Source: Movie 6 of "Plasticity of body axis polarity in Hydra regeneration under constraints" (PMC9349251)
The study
The authors cut tissue rings from the body of two separate Hydra (Hydra vulgaris AEP, a transgenic strain with lifeact-GFP in the ectoderm), thread them on a wire in a chosen orientation so that they fuse over about 6-8 h, then remove the wire and film the composite "ring doublet" as it regenerates.

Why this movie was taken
It is an example of the foot-to-foot (F2F) configuration, in which the two rings adhere at their originally foot-facing sides, so both free ends were originally head-facing. One ring comes from above and one from below the middle of the parent animal; which colour is which is not stated for this movie. Left panel: bright field. Right panel: epifluorescence (the printed caption gives the opposite order). Green (Texas Red 3 kD dextran) and magenta (Alexa Fluor 647 10 kD dextran) are false colours for cell-filling dyes marking tissue from each parent; they do not report gene activity. The clock shows hours:minutes after excision, from 09:15 to 42:00, about 15 min per frame. Scale bar 200 µm.

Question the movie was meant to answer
How does a foot-to-foot doublet change shape over time, and what structures, if any, form from each labelled tissue and where?

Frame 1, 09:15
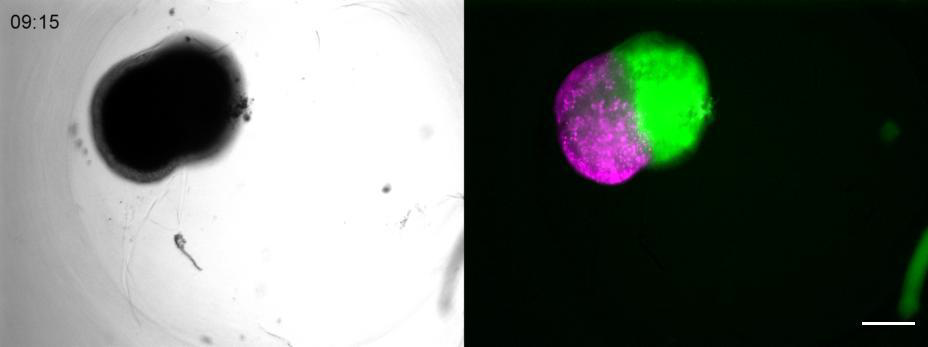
A Hydra body is a tube of two epithelial layers, ectoderm and endoderm, bound to a shared extracellular matrix, the mesoglea. Both layers carry contractile actin fibres, mainly lengthwise in the ectoderm and circumferential in the endoderm. From other work, an excised piece normally keeps its polarity: its head-facing end sets up a Wnt-producing organizer and makes a head, and the opposite end makes a foot. Here that memory is put in conflict. Two foot-facing ends are joined, leaving two free ends that both once faced a head. The tissue could make two heads with a foot between them, or one ring could dominate and force the other to reverse. The rings' different origins along the parent axis may bias the outcome.

At 09:15 the rings have already joined into one compact, opaque body with no open end visible. A paler rim, probably ectoderm, runs around the dense interior. A shallow groove still marks the junction, and the Texas Red and Alexa 647 dextrans meet at a fairly sharp boundary, so the two cell populations adhere but have hardly mixed. Dark cellular material clings to the outer end of the Texas Red half, possibly cells shed where the cut end sealed. No tentacles, mouth cone or foot are visible yet.

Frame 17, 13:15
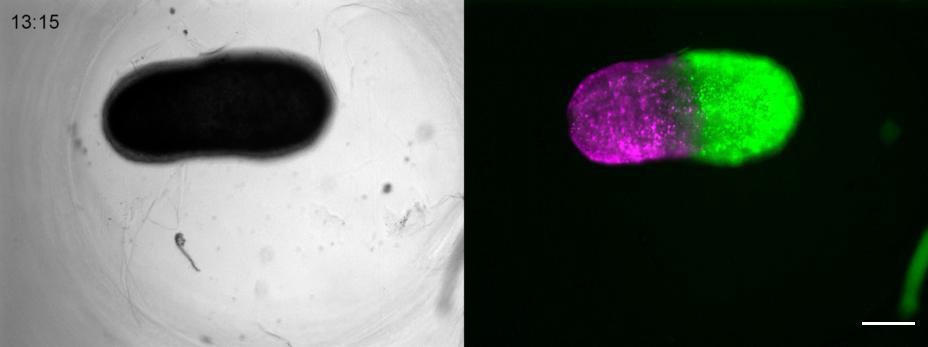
The doublet is lengthening along the axis both rings inherited, becoming one cylindrical body, but it does so in pulses. It stretches from about 620 to 820 µm by 10:45, draws back to 660 µm by 11:45 while widening, springs out to 850 µm by 12:00, and after another dip holds about 870-930 µm from 12:30. Length gained and lost within 15 to 60 minutes points to contraction and relaxation of the lengthwise ectodermal fibres, not to growth, so the joined body already behaves as one muscular tube. Beneath these pulses the volume estimated from the outline rises by about a quarter from 09:30 to 13:15, and the wall lets slightly more light through. That fits water collecting in the cavity, as in other regenerating Hydra tissue (PMC8664257).

A waist persists on the flanks, with a few dark granules beside the junction from about 12:00, and is shallow by 13:15, which fits the two epithelial layers becoming mechanically continuous across the graft. The Texas Red and Alexa 647 territories stay at opposite ends, but their border softens into a dim zone with speckles of both dyes. Limited intermingling, migrating interstitial cells, or ectoderm and endoderm joining at offset positions could each explain that.

The dark cells have left the Texas Red end by 10:00. Both ends remain smooth and rounded, so neither has visibly become a head.

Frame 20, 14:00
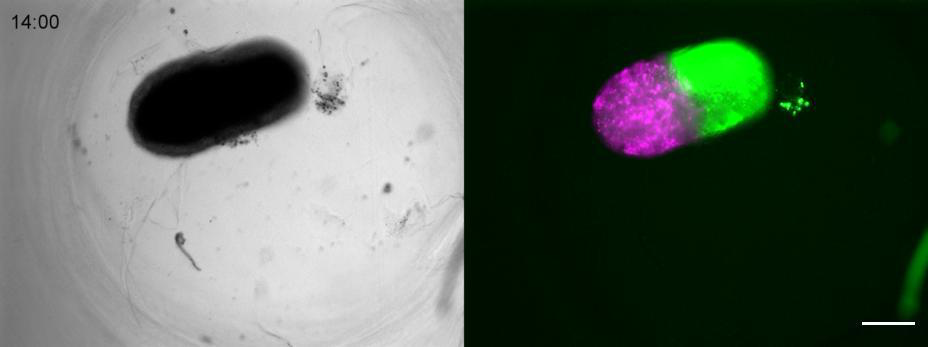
The doublet contracts along its axis, then discharges its contents. It is longest at 13:30, about 930 µm, but by 13:45 has shortened to under 700 µm and become barrel-shaped, wider in proportion so that its estimated volume hardly changes. The speed fits contraction of the lengthwise ectodermal fibres raising pressure in the fluid-filled cavity. By 14:00 it is no longer, yet its width has fallen from about 445 to 320 µm and it is uniformly opaque again. The estimated volume drops by roughly 40%, and tilt cannot explain the loss of width. Fresh cell clumps lie off the Texas Red end, some carrying that dye, and more dark material sits along the flank near the junction.

In other Hydra regenerates, the cavity fills osmotically and ruptures when a contraction acts on the swollen tissue, chiefly at the future head site (PMC11925399). A temporary opening at the Texas Red end, expelling fluid and loose cells, is therefore likely, but no hole is resolved and this is not evidence of a mouth. The dark cells there at 09:15 could have come from an earlier discharge.

The dye territories remain separate; the brighter Texas Red flank probably reflects contraction or rotation. The earlier lengthening was part reversible posture, part filling.

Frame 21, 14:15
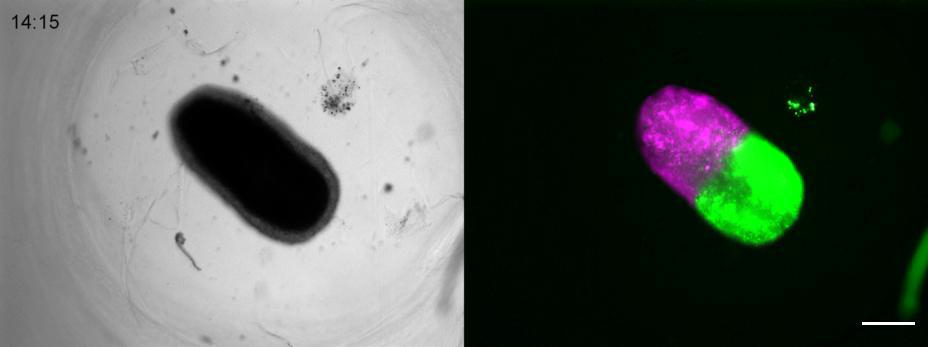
The doublet swings about 60° and slightly re-extends, probably through uneven contraction and relaxation of its muscle-like epithelial cells. Its Texas Red end now points away from the shed cells, which barely move. That argues against a current sweeping everything along and confirms that these cells are detached. Hydra ectoderm has no swimming cilia, so muscle movement is the likelier driver, though recoil from another discharge between frames can't be excluded.

Length goes from about 700 to 720 µm and width recovers a little too, but the estimated volume stays about a third below that of the swollen barrel at 13:45. The lost fluid has therefore not come back, as expected if the cavity emptied and must refill slowly.

The Texas Red half now shows a dim, speckled patch beside the junction that was less exposed before. The body has probably rolled to reveal unevenly labelled cells; such a change within 15 minutes need not mean migration. The two territories still meet at mid-body, and both ends stay smooth and closed, with no head or foot visible.

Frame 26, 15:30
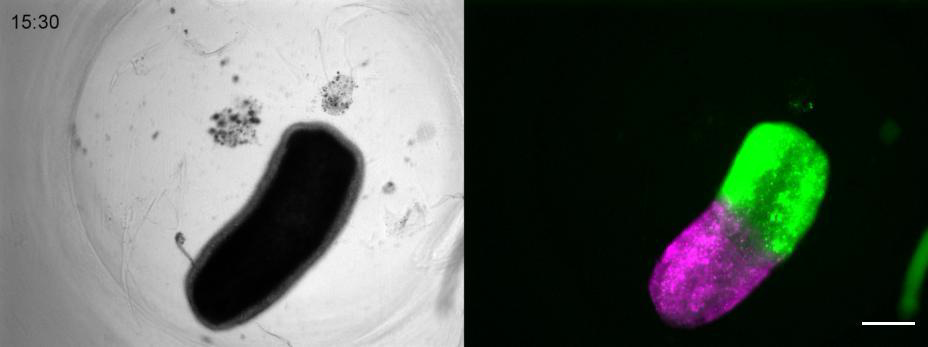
The doublet goes through a large, reversible contraction while its emptied cavity slowly refills. It stays extended until 14:45, is almost as wide as it is long at 15:00 (roughly 500 µm each way), then re-extends to about 880 µm by 15:30. Broadening while shortening fits shortening of the ectoderm's lengthwise fibres around a roughly constant volume, although end-on tilt may exaggerate it, and such rapid recovery supports muscle-like action over tissue remodelling. The 15:00 ball is clearly smaller than the equally contracted barrel of 13:45, so the fluid lost then is still mostly missing. Estimated volume climbs only gradually, to about three quarters of the earlier peak by 15:30, and the slow rise fits osmotic inflow.

A second dark clump lies beside the contracted body near the junction, with no detectable dye. It may be the material previously clinging to that flank, shaken loose. The volume does not fall at this step, which argues against another large discharge, and no opening is visible.

By 15:30 the body is bent like a banana, so one flank is probably more contracted than the other, and both rings share the curve, suggesting mechanical continuity across the graft. The larger speckled area in the Texas Red half fits further rolling. The dye territories still meet at mid-body; neither end shows tentacles or a foot.

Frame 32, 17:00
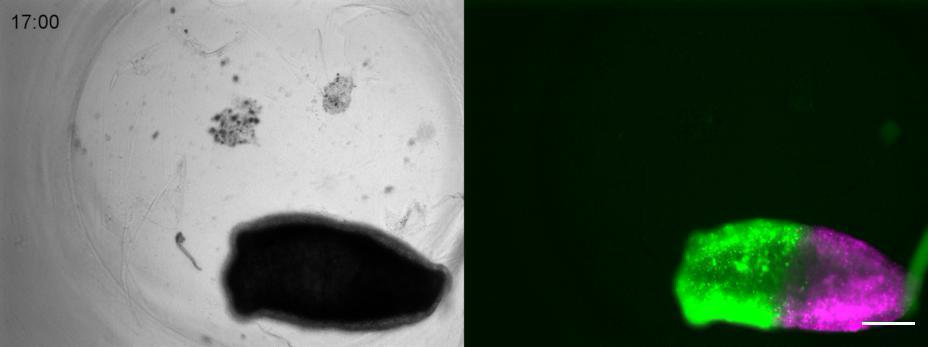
The doublet keeps cycling between extension and contraction, while its Texas Red end holds a less rounded shape. From 15:45 to 16:30 the body swings around and bends, then draws into a ball by 16:45, roughly 500–600 µm across. By 17:00 it has stretched back to about 850 µm. This repeats the 15:00 episode, supporting bouts of lengthwise ectodermal contraction. No fresh cells appear around the ball, so this contraction shows no sign of a discharge.

The Texas Red end looks blunt and angular by 16:15–16:30, and after the contraction it has shoulders again, with a shallow notch. Recurring corners could be very early bulging where tentacles will form, but folds from uneven contraction are equally plausible. The Alexa 647 end, rounded at 16:00, narrows to a small tip at 17:00. That could be local constriction or contact with the nearby fibre, and one frame cannot show foot formation.

The dye territories remain apart, and the dim lengthwise stripe in the Texas Red half stays with the tissue through bending, supporting patchy labelling.

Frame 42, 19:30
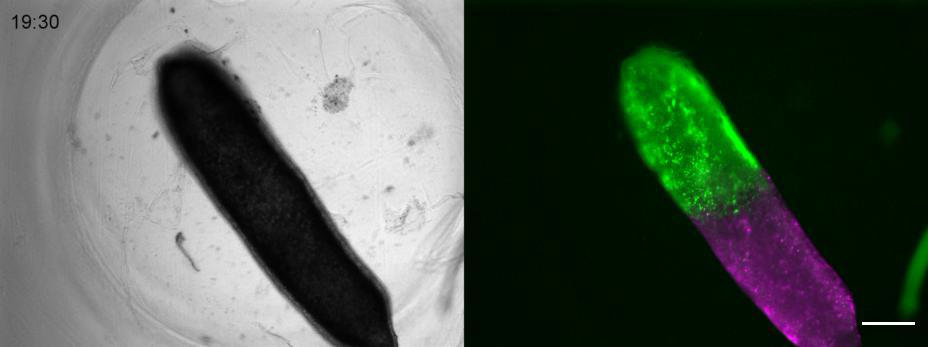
The doublet now extends much further than before, still interrupted by contraction, as its lengthwise ectodermal fibres relax, circular endodermal fibres probably squeeze it and its cavity fills. It exceeds 1,100 µm at 17:30, shortens to about 830 µm at 17:45, then reaches at least 1,400 µm by 19:30, with one end out of view. Both territories lengthen while the body slims to about 330-350 µm. Most of this is muscle-like reshaping, but the estimated volume also rises by at least 15% and the column becomes less opaque, so fluid inflow contributes. Neither requires tissue growth.

At 18:45 a neck pinches in behind the Texas Red end and is gone by 19:00. That fits a local ring contraction, probably endodermal, rather than a permanent boundary.

The Texas Red end shows corners or small nubs repeatedly until 19:00, which keeps tentacle budding possible. Its smooth, tapered outline at 19:30 weakens that case, though the angle and focus differ. The Alexa 647 end, rounded at 17:45, has a small rounded nub by 19:00-19:15; a local contraction, a tentacle bud or an early foot could each look like this. The Texas Red end then swings widely while the Alexa 647 end moves little, but attachment is unproven.

The dyes still meet near mid-body.

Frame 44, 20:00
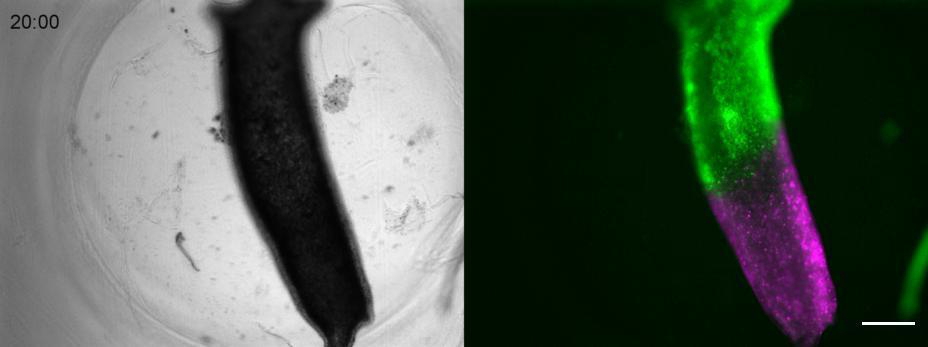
The doublet makes another quick contraction and extension, and its two ends now look more different from each other. From at least 1,400 µm it shortens to about 1,200 µm at 19:45, its middle bulging to roughly 430 µm while the Texas Red half stays slim. Fluid pushed from a constricted region into a relaxed one would explain this. By 20:00 it again outgrows the field, with both ends cut off.

The Texas Red end now flares into shoulders on both sides, wider than the column behind it. The smooth outline at 19:30 therefore counts less against tentacle budding than I suggested. Paired flaring fits tentacle bases around a forming head, though no free tentacle or mouth is visible and contraction folds remain possible.

The Alexa 647 end steps abruptly down to a narrow stalk, about 125 µm wide, yet it tapered to a blunt tip at 19:45. Either the narrowing is reversible or the body had turned the stalk out of sight. With a similar nub at 19:00-19:15, an outgrowth such as a first tentacle or an early foot is as likely as local constriction. The dye border remains near mid-body.

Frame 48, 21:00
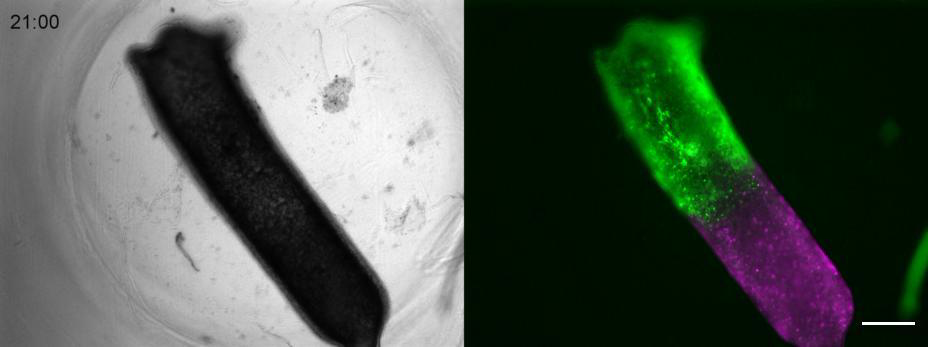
The Texas Red ring is probably building a head at its free end, the end that originally faced a head, so this ring appears to keep its polarity. From 20:15 its rim carries nubs on both sides of a low central dome, the arrangement expected of tentacle buds around a hypostome (mouth cone). One nub flattens into a corner at 20:45, perhaps because the body rotates, and stands out again by 21:00. The overall pattern lasts through bending, widening and re-extension, which makes contraction folds less likely. The nubs carry Texas Red, so they come from this ring alone. No mouth opening is resolved.

The muscle cycle continues: the column thickens by 20:45, then straightens and slims to at least 1,350 µm. The cavity also goes on filling, with a slowly rising estimated volume and a column that still lets more light through than in the first hours.

The Alexa 647 end narrows again at 20:45 and 21:00, and stays near one spot while the budding end swings. Its tip is out of view, so neither attachment nor a foot is shown.

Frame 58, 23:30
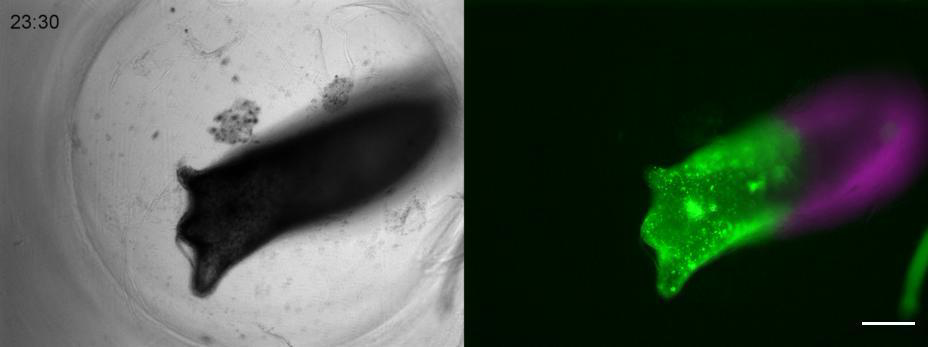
The Texas Red ring is now growing tentacles, so the case for a head at its originally head-facing end is much stronger. Nubs on both sides of the rim stand out at 21:45, 22:15 and 23:00, despite apparent rotation. By 23:30 at least three projections ring the end, the longest about 100-150 µm, and all carry Texas Red. A mouth is still not resolved.

The doublet is also the most swollen it has been. By 23:15 it is over 1,650 µm long with a column about 350 µm wide, so its estimated volume is more than twice that just after the 14:00 discharge, and the stretched wall is at its most translucent. Extension alone would thin the column, so fluid has accumulated.

The Alexa 647 end shows a thin process with a rounded tip at 21:30, and a similar one through repeated bending at 21:45, 22:45 and 23:00. This persistence favours a real structure over passing constriction. It could be a single early tentacle or a narrow foot, and its shape does not settle which.

By 23:30 the body has swung and shortened, and the blurred Alexa 647 end lies away from its earlier pivot, so any attachment has let go. The cell clump exposed beside the head is the one shed at 15:00, which the column had been covering, so it does not mark a new expulsion. The dye border remains at mid-body.

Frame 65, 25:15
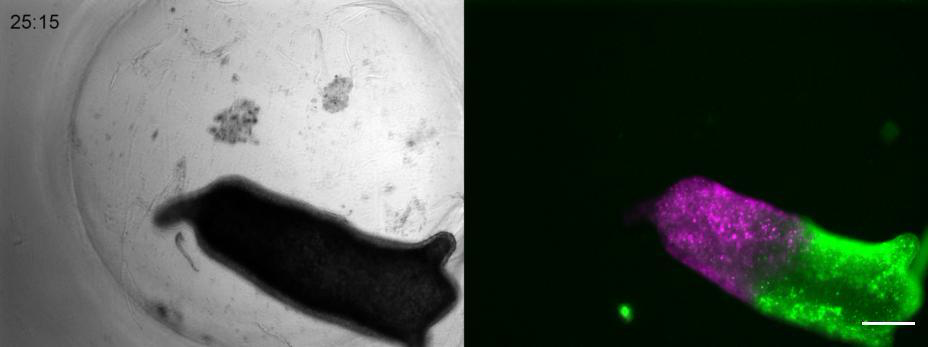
The swollen doublet collapses and sheds cells beside its new head. Between 23:15 and 23:45 its column narrows from about 350 to 305 µm while shortening from over 1,650 to about 1,170 µm. Estimated volume falls by roughly 40% and the translucent column turns dark again, which muscle contraction alone would not do. At 23:45 a bright Texas Red-positive clump has appeared near the head where nothing lay before, and it then stays put. Cells and fluid were therefore probably expelled at the Texas Red end, through a rupture or an early mouth, though no opening is visible. By 25:15 the volume has partly recovered.

The head's structures survive the collapse: a broad-based bud looks more finger-like by 24:45-25:00, and a low dome between buds at 24:00-24:15 fits a hypostome.

The Alexa 647 end now carries a lasting process, so transient constriction no longer explains the narrowing there. At 24:00 the body is only about 1,000 µm long overall, yet the process neither swells nor retracts, and it stays about 130-150 µm long as the body re-extends to nearly 1,200 µm. It is slender, set off toward one side and bends on its own, which fits a single tentacle better than the tapering end of a foot, though neither is proven. Its faint Alexa 647 signal may reflect thinness or sparse labelling. The dye border holds at mid-body.

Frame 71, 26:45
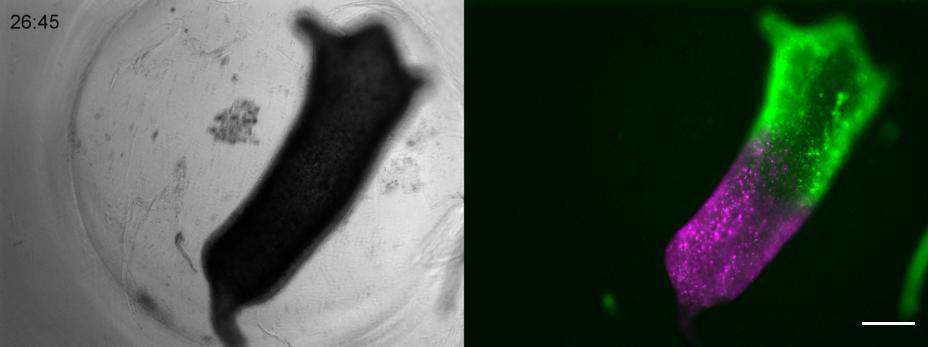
The Texas Red ring's head is becoming a clear crown of tentacles. When the body contracts at 26:30, two finger-like projections flank a rounded central lobe that was a pointed cone at 26:00. The lobe could be the hypostome or a third tentacle seen front-on, and no mouth is resolved. The buds stand out rather than flatten as the column shortens from about 1,140 to 720 µm and broadens, so they are built structures and not folds.

The recovery is fast: by 26:45 the column is back to roughly 1,150 µm and the head has swung far around, consistent with bouts of ectodermal shortening followed by relaxation. No volume is lost in this contraction; the cavity has instead been refilling since the collapse before 23:45.

The opposite process again persists through contraction and carries faint Alexa 647 signal, so it probably comes from that ring. Its tip was drawn some 270 µm toward the head at 26:30, which argues against a firmly attached foot at that moment. At 26:45 it tapers more smoothly out of the column, which keeps a foot possible, but it remains slender and set to one side, as a tentacle would be. The dye border stays at mid-body.

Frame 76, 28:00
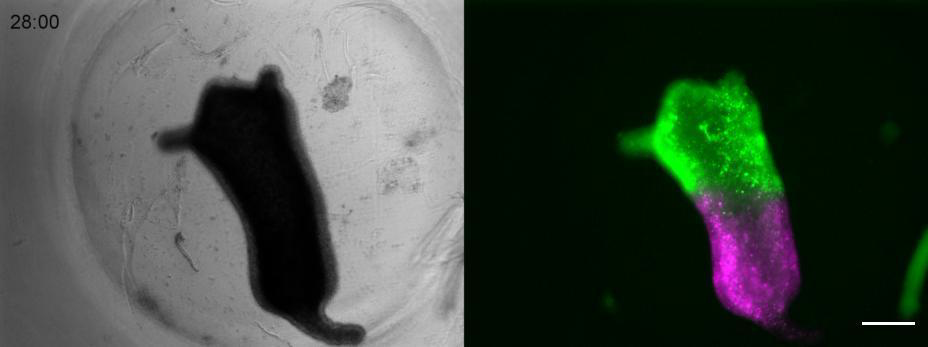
The doublet empties again, while its Texas Red head keeps developing. Between 27:00 and 27:30 the body ends up much shorter, about 900 µm of column against 1,200 µm at 26:45, yet no wider. Estimated volume drops by about 30% and the column darkens, so this is fluid loss and not just contraction. The head was partly out of view, and no shed cells are seen, so the exit point is unknown.

The Texas Red ring's tentacles are developing unevenly. One is now a slim finger about 150 µm long that keeps its shape through the collapse. A second is still a short, rounded bud, and the low rim between them could be the hypostome, with no visible mouth. Staggered initiation would explain the difference, though foreshortening or contraction of the shorter tentacle may add to it.

At the opposite end, the process is drawn toward the head by the 27:30 shortening, then drops back by 28:00 as the body re-extends and bends, again showing no firm anchorage. At about 170-180 µm it now matches the long tentacle in width, and its blunt tip and sideways bend also look tentacle-like. If it is a tentacle, the Alexa 647 ring has kept some head-forming polarity. The dye border stays at mid-body.

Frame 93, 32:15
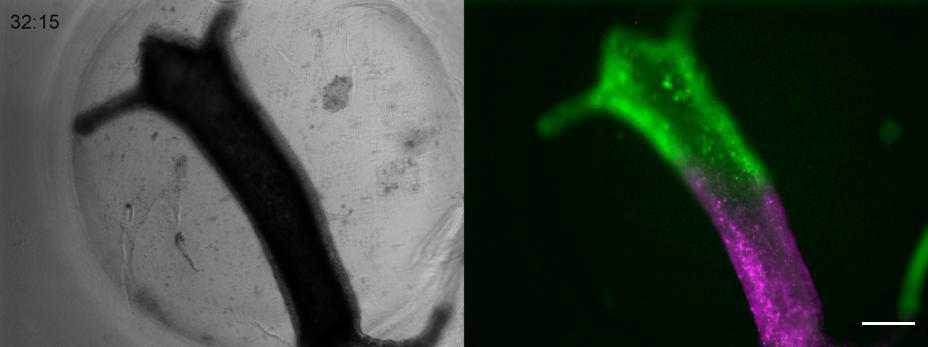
The Texas Red ring is lengthening its tentacles well beyond the bud stage. The longer one grows from roughly 135 to 280 µm, and the late one changes from a short bud into a finger of about 130-150 µm. From other work, column cells feed into the tentacle bases and become tentacle cells. Tentacles also contract with the body: when the doublet draws into a ball at 30:00, the longer one shortens to little over 110 µm and re-extends by 30:15, so part of the measured length is posture. At 30:00 three Texas Red-labelled projections stand out around the head; the middle one is a third bud or the hypostome, and no mouth is resolved.

The body loses fluid once more. Its estimated volume is about 80-85 nl at 29:45-30:00 but under 60 nl at 30:45, when the column is slimmer and darker and fresh dark specks surround the Texas Red head. A discharge at that end is likely, though no opening is seen.

The opposite process also lengthens, from about 170 µm to over 300 µm by 30:15-31:45, and stays slender, bendable and blunt-tipped. Growth alongside the head's tentacles strengthens the tentacle reading, and with it retained head-forming polarity in the Alexa 647 ring. Only one such process is visible, however, and at 30:15 it tapers from near the end's centre, so a foot stays possible. The dye border remains at mid-body.

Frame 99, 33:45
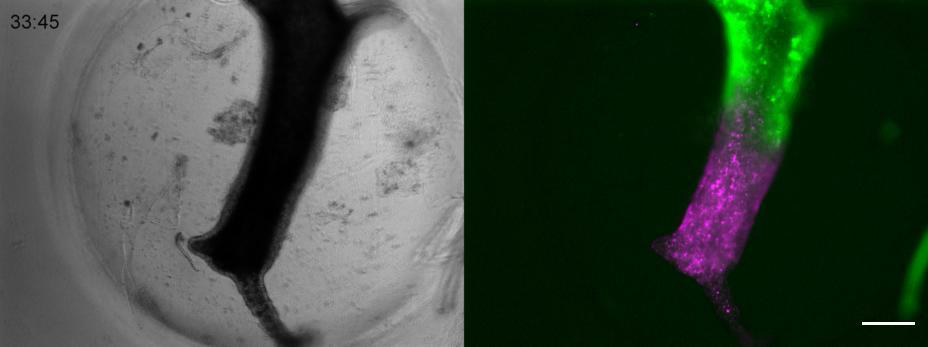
The Alexa 647 ring is probably making a head too, at its own originally head-facing end. When the column rolls and shifts between 33:00 and 33:15, that end shows two outgrowths: the familiar slender process and, beside it on the rim, a new nub. By 33:45 the nub is a pointed projection of roughly 100 µm, though a change in viewing angle may add to its apparent growth. Both carry Alexa 647. A foot would normally be a single tapered peduncle, so two projections on a broad rim fit a tentacle with a second tentacle bud or a hypostome. The long process also looks beaded, as expected of tentacles packed with nematocyte batteries, though that is only suggestive.

This settles the slender process as more likely a tentacle than a foot, and both rings seem to have kept their original polarity. Because the roll exposed the nub, it may have started somewhat before 33:15 on the hidden side. No mouth is resolved at this end, and no foot is visible at the still-distinct dye border.

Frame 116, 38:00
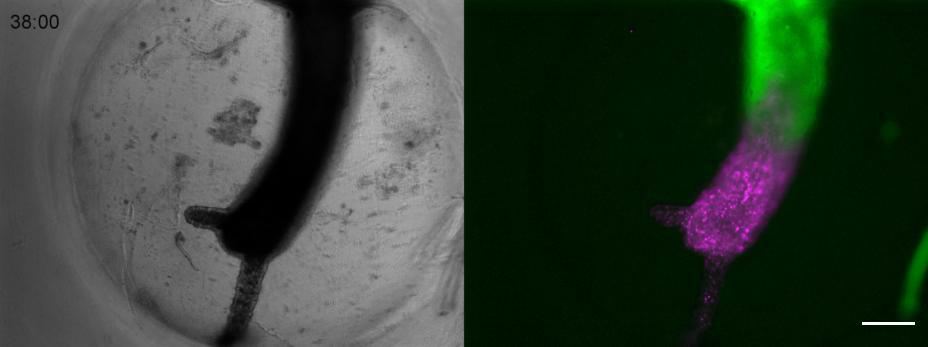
The Alexa 647 ring is turning its second outgrowth into a tentacle, which makes a head at this originally head-facing end much more convincing. The pointed projection rounds off by 35:15, becomes finger-like by 36:30, and by 38:00 is parallel-sided and about 160 µm long. It grows steadily while the column's posture changes little, so viewing angle no longer explains it. This finger shape also rules against its being the hypostome. The rounded rim between the two tentacles is a better candidate, though no mouth is resolved.

Both tentacles carry sparse Alexa 647 speckles, so they arise from this ring, probably as column cells move into their bases and differentiate. The older one is still far longer, over 300 µm, so this head also adds tentacles in a staggered order.

The Texas Red head is now out of view. The dye border blurs by 38:00, probably from defocus as the body bends, and no foot appears there.

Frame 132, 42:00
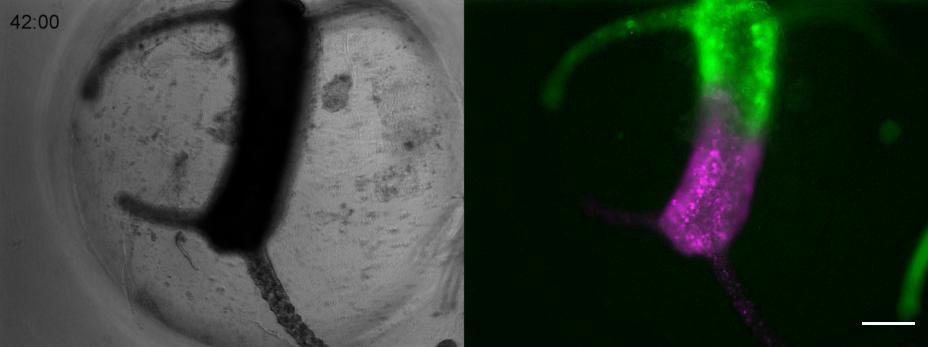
The doublet ends the movie as one column with a head at each end, so both rings have kept their original polarity. The Texas Red ring's head swings back into view by 38:45 with a flared, angular rim. From 40:15 its tentacles arch out on opposite sides of the column, the more visible one about 650 µm long and carrying Texas Red. In the Alexa 647 ring, the younger tentacle roughly doubles, from about 160 to 340 µm, despite apparent shortening at 40:00 that probably reflects tilt. Its older neighbour remains slender and beaded; it is seen to its tip at 39:00, about 540 µm long, and at 41:00, when it curves out to roughly 900 µm. Such a change within two hours must be largely muscle relaxation, with continued cell recruitment into the tentacle bases probably adding slower growth.

The dye border stays at mid-body, so neither ring has visibly taken over the other. No foot protrudes there, though early basal differentiation would need a marker to detect. The clumps uncovered beside the column as it shifts are the ones shed at 14:00 and 15:00, still lying where they fell, so they are not new material from the junction.

